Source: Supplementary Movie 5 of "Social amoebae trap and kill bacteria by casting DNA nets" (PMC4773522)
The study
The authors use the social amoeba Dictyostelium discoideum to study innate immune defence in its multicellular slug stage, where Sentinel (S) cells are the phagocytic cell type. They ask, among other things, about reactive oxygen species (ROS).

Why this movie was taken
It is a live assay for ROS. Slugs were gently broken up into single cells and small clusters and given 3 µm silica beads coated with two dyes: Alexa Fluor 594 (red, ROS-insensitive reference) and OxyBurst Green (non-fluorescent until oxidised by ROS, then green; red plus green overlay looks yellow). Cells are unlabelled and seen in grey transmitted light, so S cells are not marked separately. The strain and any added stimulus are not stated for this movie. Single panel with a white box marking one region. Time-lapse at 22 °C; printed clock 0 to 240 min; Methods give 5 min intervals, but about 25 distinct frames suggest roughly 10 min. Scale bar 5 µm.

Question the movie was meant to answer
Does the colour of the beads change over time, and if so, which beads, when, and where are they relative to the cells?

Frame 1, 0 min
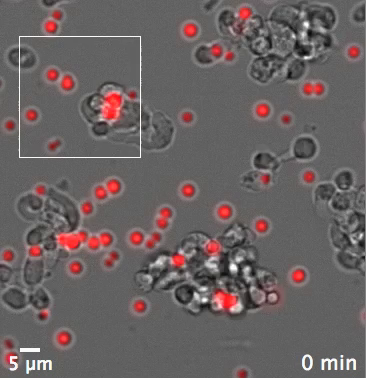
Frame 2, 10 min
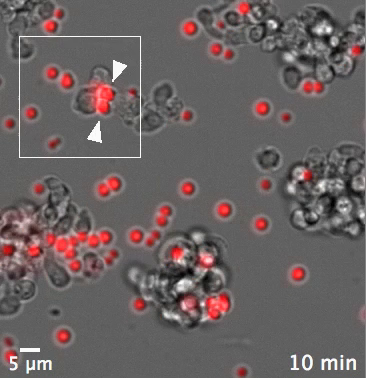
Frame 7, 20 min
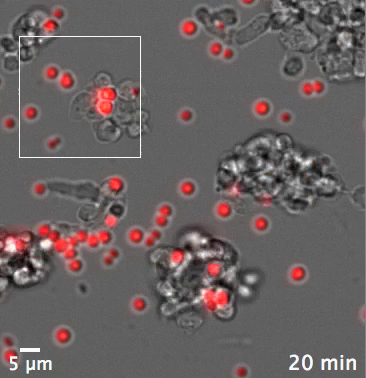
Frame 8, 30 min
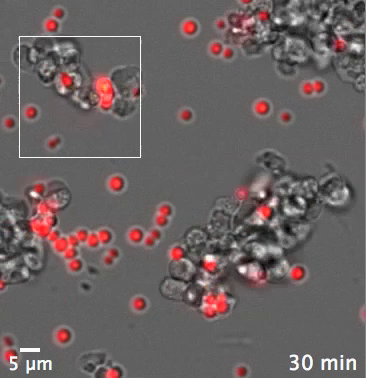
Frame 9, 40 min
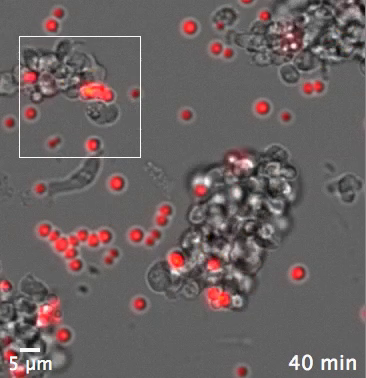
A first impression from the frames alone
Lasting oxidation builds up at two nearly fixed sites that the cells flow over. Compared across the contact sheets, the boxed bead group and the tight cluster each stay within roughly one cell diameter of their 0 min positions for 240 min. Meanwhile the lower mass moves, stretches, leaves and returns by many cell diameters. These sites end with the strongest OxyBurst signal. Beads that were carried far, such as the pair lifted at 160 min and the cluster gathered at 190-200 min, end unoxidised or only faintly lit. This weakens the earlier reading that the responding beads were simply held by travelling cells. Possible explanations are a sessile holding cell, adhesive material fixing the beads to the substrate, or a ROS dose that accumulates over repeated visits to one place. Many free beads are also stuck down, so immobility alone is not the cause.

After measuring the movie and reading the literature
Oxidised beads stay near home; place not shown causal
In one movie, the two bead groups that report the most oxidation stay within about a cell's width of where they began while amoebae move over them, but beads stuck elsewhere mostly stay dark and two carried groups light up, so there is no evidence that the place itself decides oxidation.

No test here can show which beads were inside cells, because neither membranes nor S cells are labelled. What follows concerns position and brightness at two sites in one movie.

Slug cells were given beads that turn from red to yellow when oxidised. The first reader saw that the two brightest groups, one in the box (A) and one under the lower cell mass (B), stay put while cells stream over them. That is right for 2 of 2 groups: each stays within about 5 µm of its start for 240 min and ends brightest. B keeps its signal while lying bare in two periods. The inference that these beads were not carried about by travelling cells therefore holds.

They were not glued from the start, however. At 0-100 min they shifted 4-8 px per interval, against 0.1-0.3 px for six stuck beads, although rearrangement inside a group contributes. A settles to 1-3 px steps and B to 0-1 px late in the movie.

Place is not shown to matter. None of 21 strictly immobile beads lit up, two of 24 did weakly at a looser cutoff, and outside A and B neither immobility (p=0.20) nor cell contact (p=0.45) predicts green among 32 beads. The reader's own caution, that immobility is not the cause, is supported. A fixed bead with nine contact frames stayed dark, while two carried groups reached 88 and 124, so carried beads are not always faint, though stacking may inflate these values. Signal under cells is also under-read: B jumped from 55 to 150 when uncovered.

Nor is a dose from repeated visits shown. A plateaus after 150 min with cells still around it. B is brighter after a second visit, but it restacked and also crept up while bare. Contrast is exaggerated by display: in the paper's plot free beads also more than double in green, whereas most look dark in the movie.

The likeliest account is the authors': some beads are engulfed, oxidised over one to two and a half hours, and stay oxidised. Release of a packet is unsurprising, since vegetative Dictyostelium expel beads (median 61 min, PMC5900056) and the source describes bead aggregates left on tracks. A sessile cell at A or an adhesive deposit under B remains untested. The oxidation is already reported; the local position of the two brightest groups is unremarked, probably incidental, and rests on two sites.

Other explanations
1. Fixed place plus accumulating dose from passing cells, about 10%. For: B brighter after a revisit. Against: A plateaus with cells around it; B also rises while bare; contact and green are uncorrelated outside A and B (n=32); carried beads lit in 2 groups. No contact-matched bead-level test at A or B was possible.

2. Sessile holding cell, about 15%, mainly for A. For: A stays local with cells around it and moves only 1-3 px per interval from 160 min. Against: no single persisting outline can be followed; B lies bare for 2 periods without leaving. Untested without a membrane label.

3. Stacking and a clipped display floor as main cause, about 10%; as contributor likely. For: paper's free beads rise from about 1.0e5 to 2.4e5 against about 4.6e5 phagocytosed, while most look zero in the movie; green correlates with red brightness (rho 0.55, n=33); B looks stacked. Against: A is stacked at 0-10 min without green; the paper's red curve is not raised for phagocytosed beads. Floor is inferred.

4. Adhesive DNA or slime holding late B: about 35% as cause of fixation (not exclusive of the above), about 5% as cause of oxidation. For: Movie 2 lumps with propidium signal. Against: no DNA stain here; many single unlit beads are stuck too.

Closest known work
Nearest: PMC4773522 (opened; source). Same movie; oxidation and its persistence are shown. Differs: fixed and carried beads not compared. What remains new is only that the two brightest groups stay local, in one movie.
PMC5900056 (opened): vegetative Dictyostelium expel all beads or yeast within 4 h, latex median 61 min. Same: living amoebae release beads. Differs: no ROS reporter, no slug cells.
PMC2796722 (opened, passages): exocytosis of large particles, premature if confined. Differs: yeast, no ROS.
PMC4937021 (opened, passages): same authors' review; S cells slough off, ETs depend on NOX ROS. Differs: no bead data seen.
PMC6548834 (opened by keywords, no match; abstract opening only): dendritic cells can produce phagosomal ROS for hours. Differs: mammalian, no test of place.
PMC12444860 (not opened; abstract): about 12% of neutrophil phagosomes show PI3K pulses, i.e. phagosomes differ. Differs: zebrafish, not ROS.

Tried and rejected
- Immobility as predictor: 0 of 21 strictly fixed beads lit, but no significant correlation outside A and B (n=32, p=0.20). My earlier negative correlation (rho -0.39) is withdrawn as evidence.
- My earlier statement that the bead beside A was in cell contact about half the time is withdrawn: it counted frames before the bead arrived. P and Q contact counts in a check have the same fault.
- Contact dose: no correlation (rho -0.14, p=0.45), with an imperfect mask (some beads beside neighbours score nearly continuous contact).
- Drift and held frames: excluded by stuck beads.
- Green clipping: at most 29 pixels in the A and B windows, so peaks near the top are compressed.
- A free-bead selection failed (a check error) and was replaced in checks.

